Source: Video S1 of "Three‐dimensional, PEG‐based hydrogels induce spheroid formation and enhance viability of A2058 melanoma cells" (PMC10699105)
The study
The authors culture human skin-derived cell lines on synthetic silylated-PEG hydrogels of differing composition, treat them with the chemotherapeutic daunorubicin, and follow the cells by viability assays and automated image analysis.

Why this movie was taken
To follow the drug's effect over time in one gel, containing 10 mol% mPEG (bis-mono-ethoxysilane-PEG); a companion movie shows 15 mol%. The cells are A2058 human melanoma, grown for 96 h on the gel before daunorubicin was added at 2.5 µM (the IC50 measured in 2D). Single cells and rounded multicellular aggregates, which the authors call spheroids, share the field. Single panel, Celldiscoverer 7 microscope, 5× objective with 2× tube lens. Images were taken every hour after treatment, up to 22 h; no clock is printed. Scale bar 200 µm. No marker is described, and the paper does not explain the orange colour. The label C11 is also unexplained, perhaps a well position.

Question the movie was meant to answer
How do the number and size of the spheroids, and the appearance of the cells, change over time, if at all, under daunorubicin in this gel?

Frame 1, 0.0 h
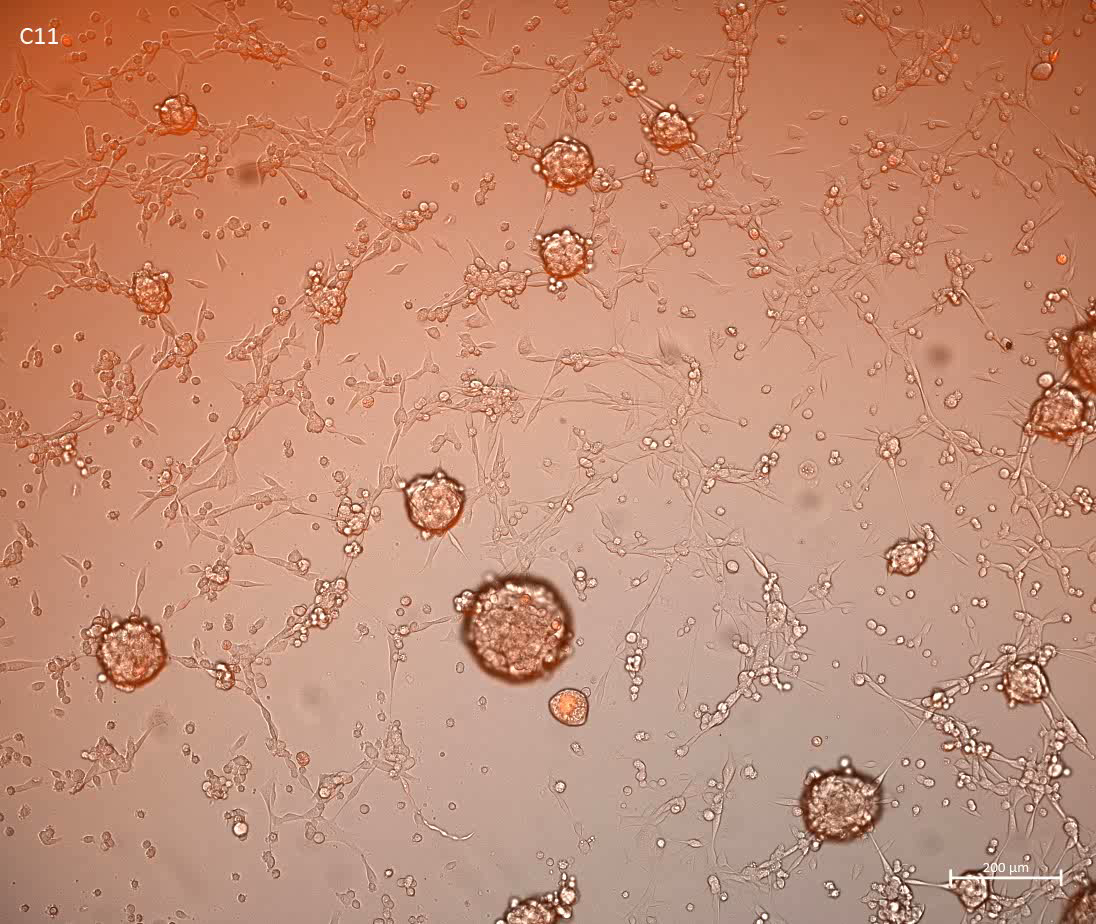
A2058 melanoma cells living on a PEG hydrogel balance two attachments, one to the gel and one to each other. Where cells grip the gel they stretch into spindles and link into branching cords. Where cohesion wins they round up and pile into aggregates. PEG itself offers few adhesion sites, so the cells probably depend on adsorbed serum proteins and matrix they secrete.

After 96 h both outcomes coexist. Thin bipolar cells form networks studded with round cells, and about a dozen compact spheroids, mostly 80–140 µm across with one near 200 µm, sit among them. Several spheroids are still tethered to cords, and round cells bead their margins, consistent with growth by recruitment as well as division. Some isolated round cells may be dividing, weakly attached or dying; shape alone cannot say.

Daunorubicin intercalates into DNA and poisons topoisomerase II, so breaks should accumulate over hours, leading to arrest or death. The test is whether spread cells and spheroids, whose cores the drug may reach slowly, respond differently. The network still looks largely intact, so this is effectively the baseline. A 70 µm smooth-edged body beside the largest spheroid, perhaps a giant cell, has a strongly tinted centre. Daunorubicin is coloured and fluorescent, so uptake is possible, but the uneven background tint prevents reading this as drug level.

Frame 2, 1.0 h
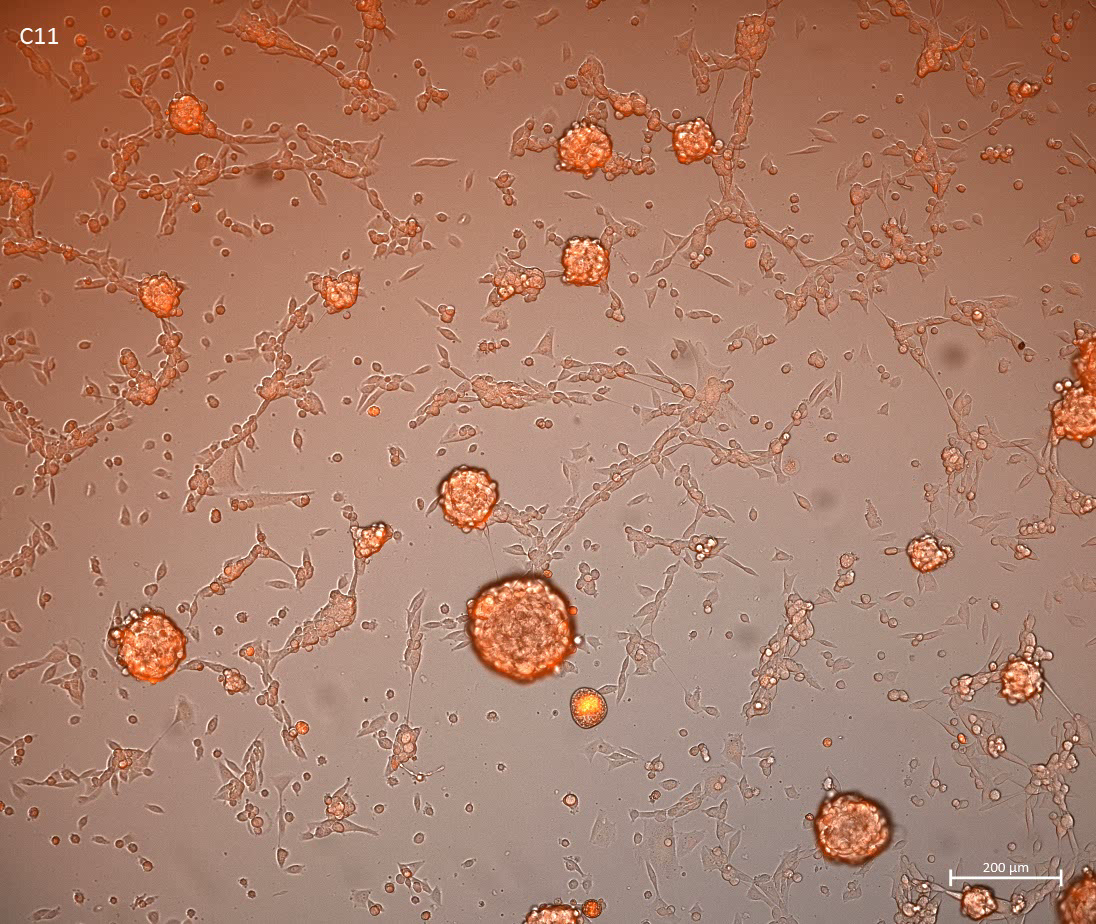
The spread cells are pulling in and the cords are contracting into shorter, thicker strands. Many long, fine processes that bridged the network at 0 h are gone, leaving stubbier spindles, detached strands and open gel. Two loose clusters along the cords have tightened into compact knots, so cell-cell cohesion is gaining over grip on the gel. Actomyosin tension acting on weak adhesions would do this within an hour. Death from DNA breaks usually takes longer, so an early drug stress or the disturbance of dosing is likelier; without an untreated control they cannot be separated.

The established spheroids keep their size, and several have fewer protruding round cells at their edges, though a focus change may contribute.

Spheroids and a few single round cells have gained tint while the gel around them has lost some. In the largest spheroid the outer cells are tinted first and the middle stays paler, as expected if daunorubicin, which is coloured and fluorescent, is diffusing in from the medium. A thicker stack of cells alone would tint the middle most, so uptake is now the likelier reading, although changed illumination means the tint is not a measure of dose.

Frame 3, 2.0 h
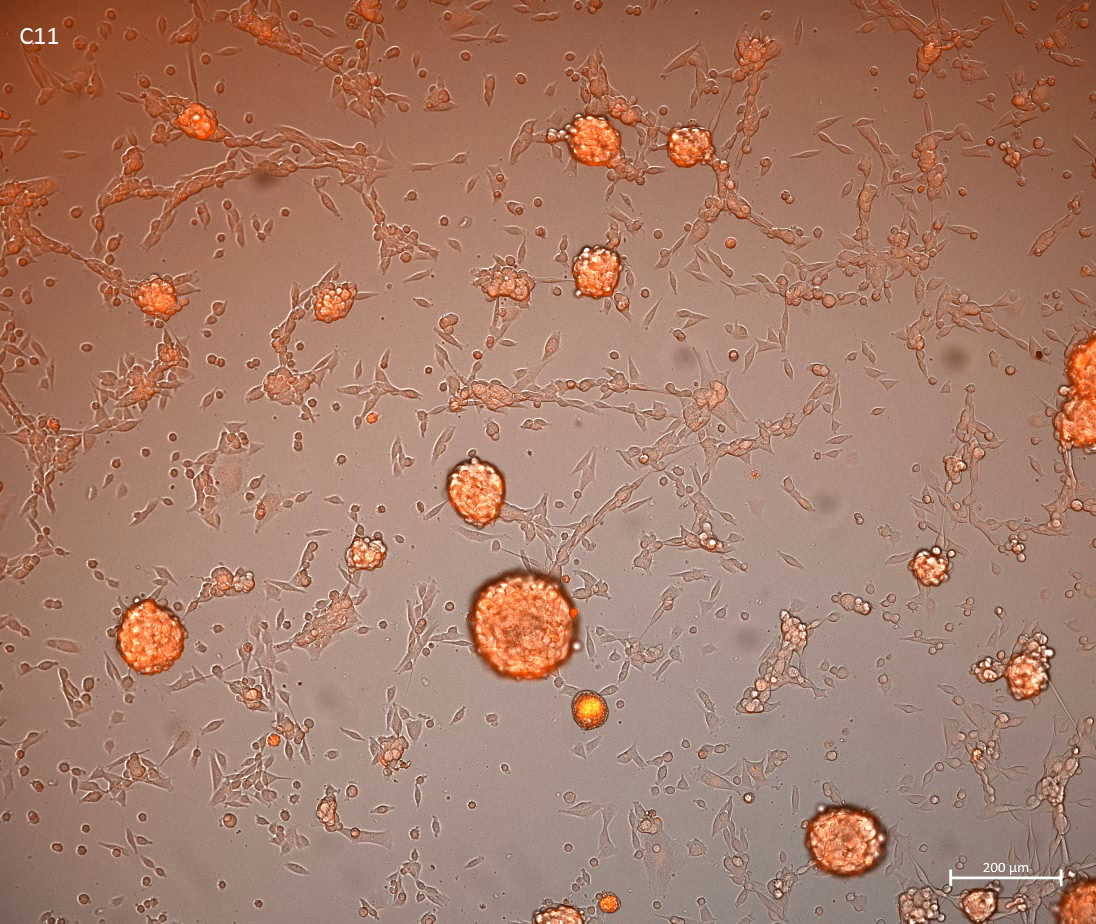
The network is remodelling through its cells' own traction. A cord hanging from one spheroid, left of centre, has snapped midway. Its upper half recoiled into a compact knot, while the cells below dispersed and some now lie broad and flat on the gel. A nearby strand has also split into a cluster and a short chain. Tension exceeding the hold of a few cell-cell contacts would explain both breaks.

Elsewhere cells are regaining grip. Pointed spindles splay from several clusters and small spheroids, and a compact cord segment has loosened and flattened. The retraction at 1 h was therefore not a one-way collapse, which favours a transient disturbance or ordinary remodelling over early drug death.

The larger spheroids keep their size, but several have smoother margins, probably because surface cells are being drawn in, although focus could contribute. Two at the edge of the field now look more tightly joined, possibly starting to fuse. The tint has deepened in every spheroid and is moving inward in the largest, whose middle is still the palest part, so the probable drug front has not yet filled its core. There is no clear wave of fragmentation or detachment, as expected if DNA damage takes longer to kill.

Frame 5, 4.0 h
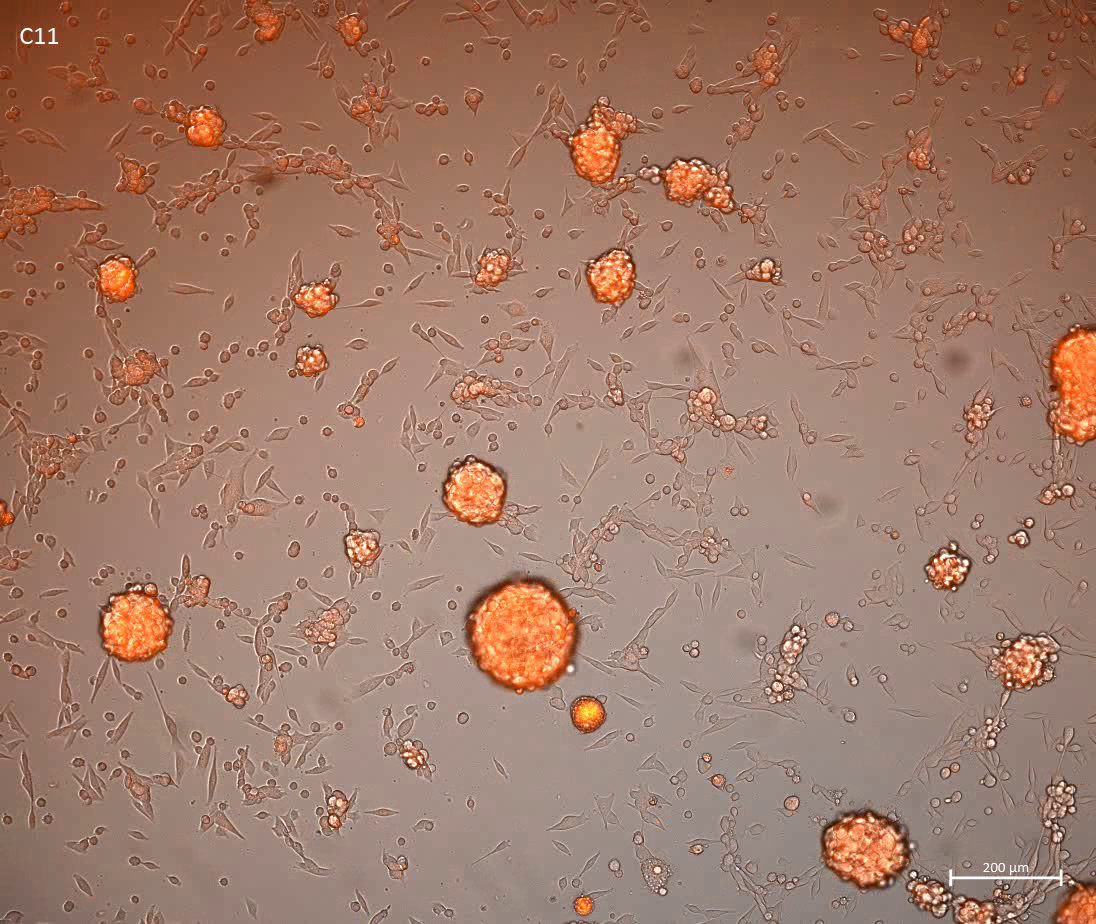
The cords are now breaking up into compact clusters, as contractile tension and cell-cell adhesion overcome grip on the gel. The long cord across the middle has parted, leaving tight knots of rounded cells separated by open gel and scattered spindles. Left of centre, a flat patch with splayed cells has pulled in, over two steps, into a small new spheroid. The regained grip at 2 h was therefore local and did not stop overall compaction.

Spheroids also take in their surroundings. One in the upper part has shifted toward its cord and gathered cells into an elongated mass, while the pair at the edge now share a nearly continuous outline, supporting fusion. Another, near the left margin, moved about 85 µm along its former tether, probably reeled in.

Aggregates thus gain cells by recruitment, without needing division. Many separate cells remain spindle-shaped, and no mass fragmentation is visible. The pale core of the largest spheroid has filled with tint and now matches its rim, so if the tint is daunorubicin the drug has probably reached the whole spheroid within about 4 h, although overlying cells also contribute to this projected view. Daunorubicin could be weakening adhesion, but ordinary aggregation on weakly adhesive PEG would look similar.

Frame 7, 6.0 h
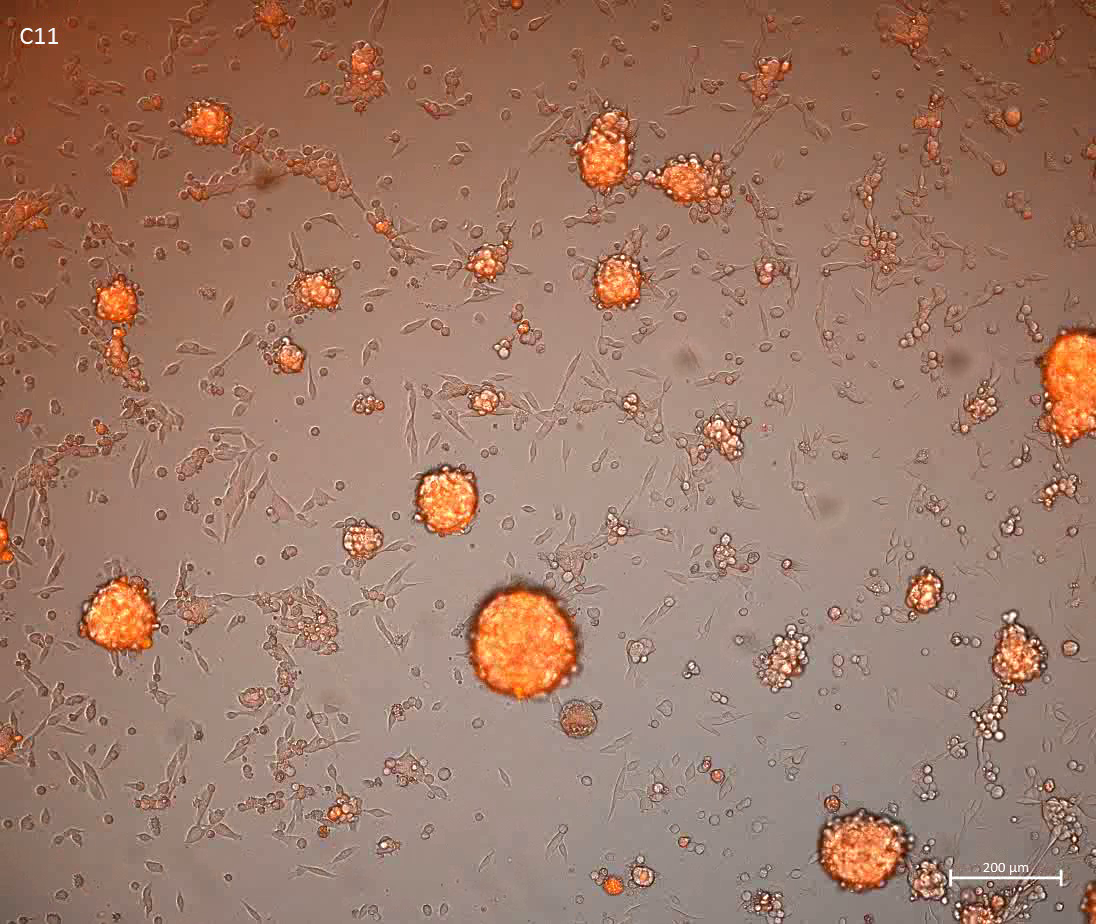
The aggregates are still drawing in neighbouring cells, and the first sign of possible cell failure has appeared. By 5 h the large smooth body beside the biggest spheroid has lost its strong central tint, leaving a pale, granular interior within a rim of similar size. Loss of membrane integrity, releasing or disorganising its contents, would fit such an abrupt change, but a shift in its height or optics could too. One body cannot be pinned on the drug.

Elsewhere, loose cells below a spheroid near the left margin have condensed into a column reaching toward it, and the mid-field cord remnants have balled into tighter clusters. The spheroid above the largest one has moved about 50 µm away from the spread cells beside it, consistent with a released tether. Attachment is not lost everywhere: a patch left of the largest spheroid has loosened among splayed spindles.

The largest spheroid keeps its size, while several others carry more round cells at their margins, through recruitment, loosening or focus. No widespread fragmentation is visible.

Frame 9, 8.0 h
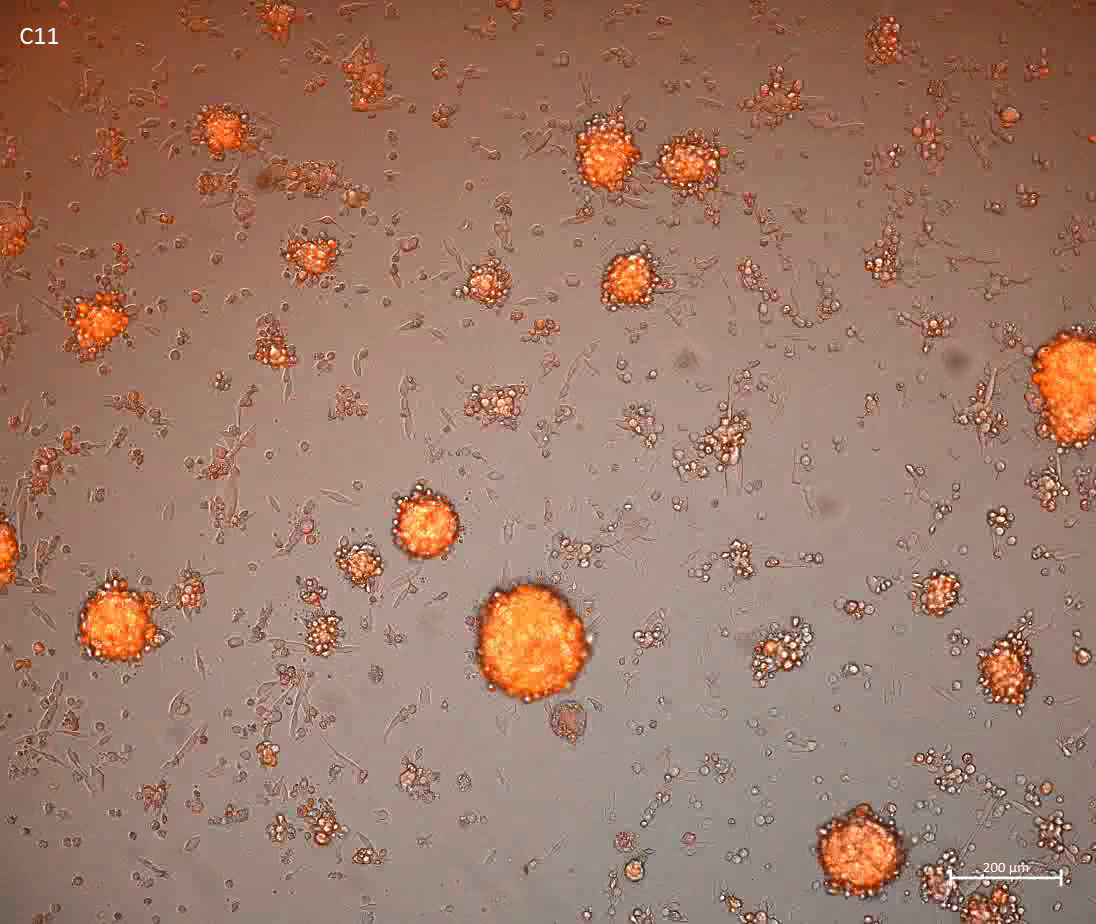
The system has shifted from cords remodelling to widespread loss of spreading, with the first plausible signs of death beyond one cell. Spindles are fewer and shorter than at 6 h, and more of the remaining cells are small and rounded. Fine particles surround some clusters, notably left of the largest spheroid, where the loosened patch balled up by 7 h and was a beaded knot by 8 h. Blebbing apoptosis after topoisomerase II damage would fit this timing, but rounding and contraction could look similar, and compression now hides the cells' surface texture.

The large smooth body keeps its outer rim around clumped, granular contents and has not regained its tint. Its apparent shape is too blurred to say whether it is collapsing.

Recruitment continues: the spheroid near the left margin has absorbed most of its column and become irregular. The cell bridge between the two upper spheroids has thinned to a few strands at most, and both are rounder. Large spheroids keep their size, but several bear more round cells at their edges, whether recruited, loosening or blebbing. Their cores stay evenly tinted and cohesive, though brightfield cannot show viability.

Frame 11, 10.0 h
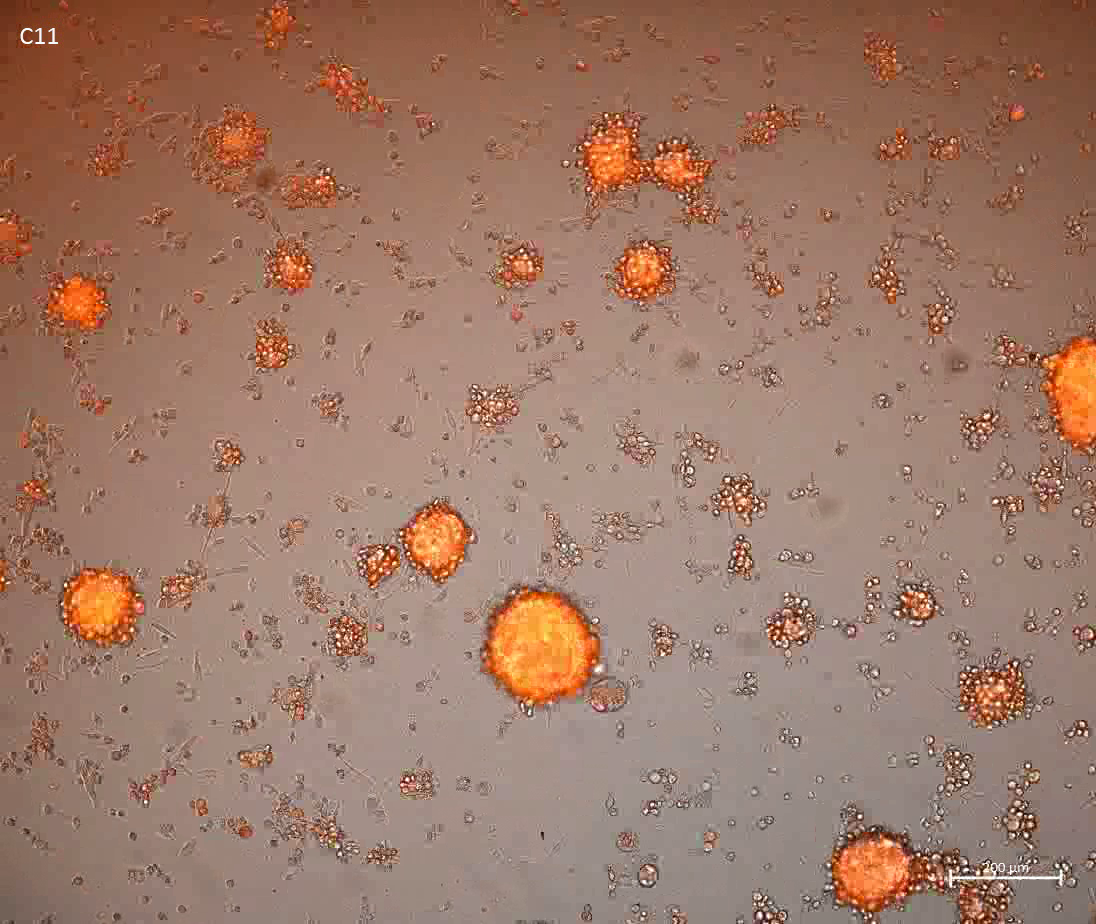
The melanoma cells continue to lose spread form, yet they still pull on one another and aggregate. Left of centre, the broad, flat cells narrow by 9 h and by 10 h leave thin, straight processes linking compact clusters, as if under tension. Dead cells would not hold such links for long, so actomyosin and cell contacts probably still work there.

Existing aggregates are converging. The two upper spheroids have closed the gap seen at 8 h and touch again through a narrow neck of cells, a small cluster has drawn up beside the spheroid above the largest one, and a bridge of cells joins the spheroid in the lower-right corner to its neighbour. Fusion can thus lower spheroid number while compaction of loose clusters adds new ones, without division.

The large smooth body still has a complete rim and lies against the largest spheroid, so it has not disintegrated, but without its earlier tint it could be either an injured giant cell or a cyst.

Separate cells look increasingly short and rounded, compatible with drug injury, while the largest spheroid keeps its size and shows no breakup.

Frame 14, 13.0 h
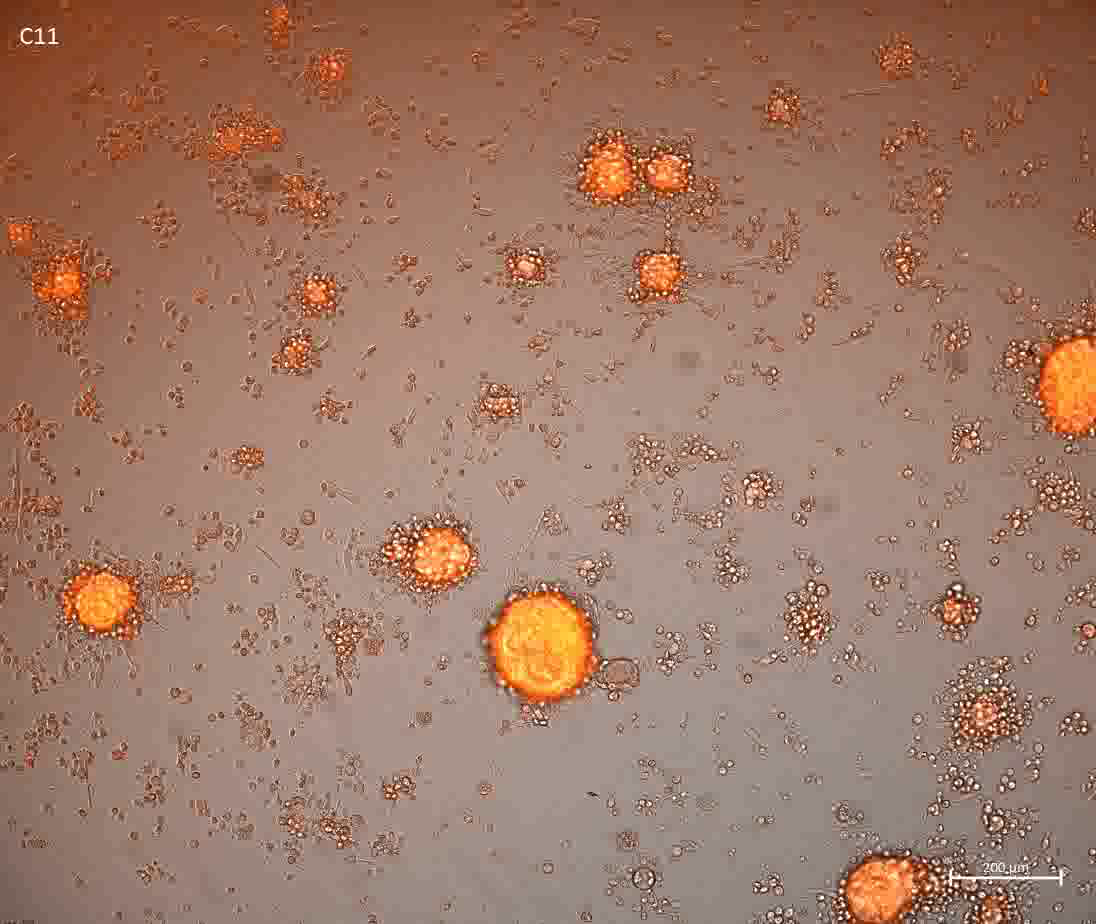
The smaller aggregates are starting to lose cohesion, while the largest holds together. The spheroid above the lower-right corner, compact at 10 h, sheds its outer layers stepwise into a wide halo of separate round cells around a shrunken core. One near the left margin and one at upper left become ragged, and several knots loosen. Failing cell-cell contacts and apoptotic rounding would fit topoisomerase II damage at this stage, though focus may exaggerate the halos. The largest spheroid stays near 200 µm across. Its core took up tint as strongly as its rim hours ago, so exclusion of the drug is a weak explanation; tighter binding or a slower response of its cells is likelier.

Joining continues alongside: the cluster beside the spheroid above the largest one touches it by 11 h and lies against its flank as a loose collar by 13 h. The straight links left of centre are gone by 11 h, so that tension was brief. A single-file column of round cells now hangs from the right member of the upper pair to the spheroid below it, so some contacts still hold.

That pair remains two distinct bodies, so their contact at 10 h was not yet fusion.

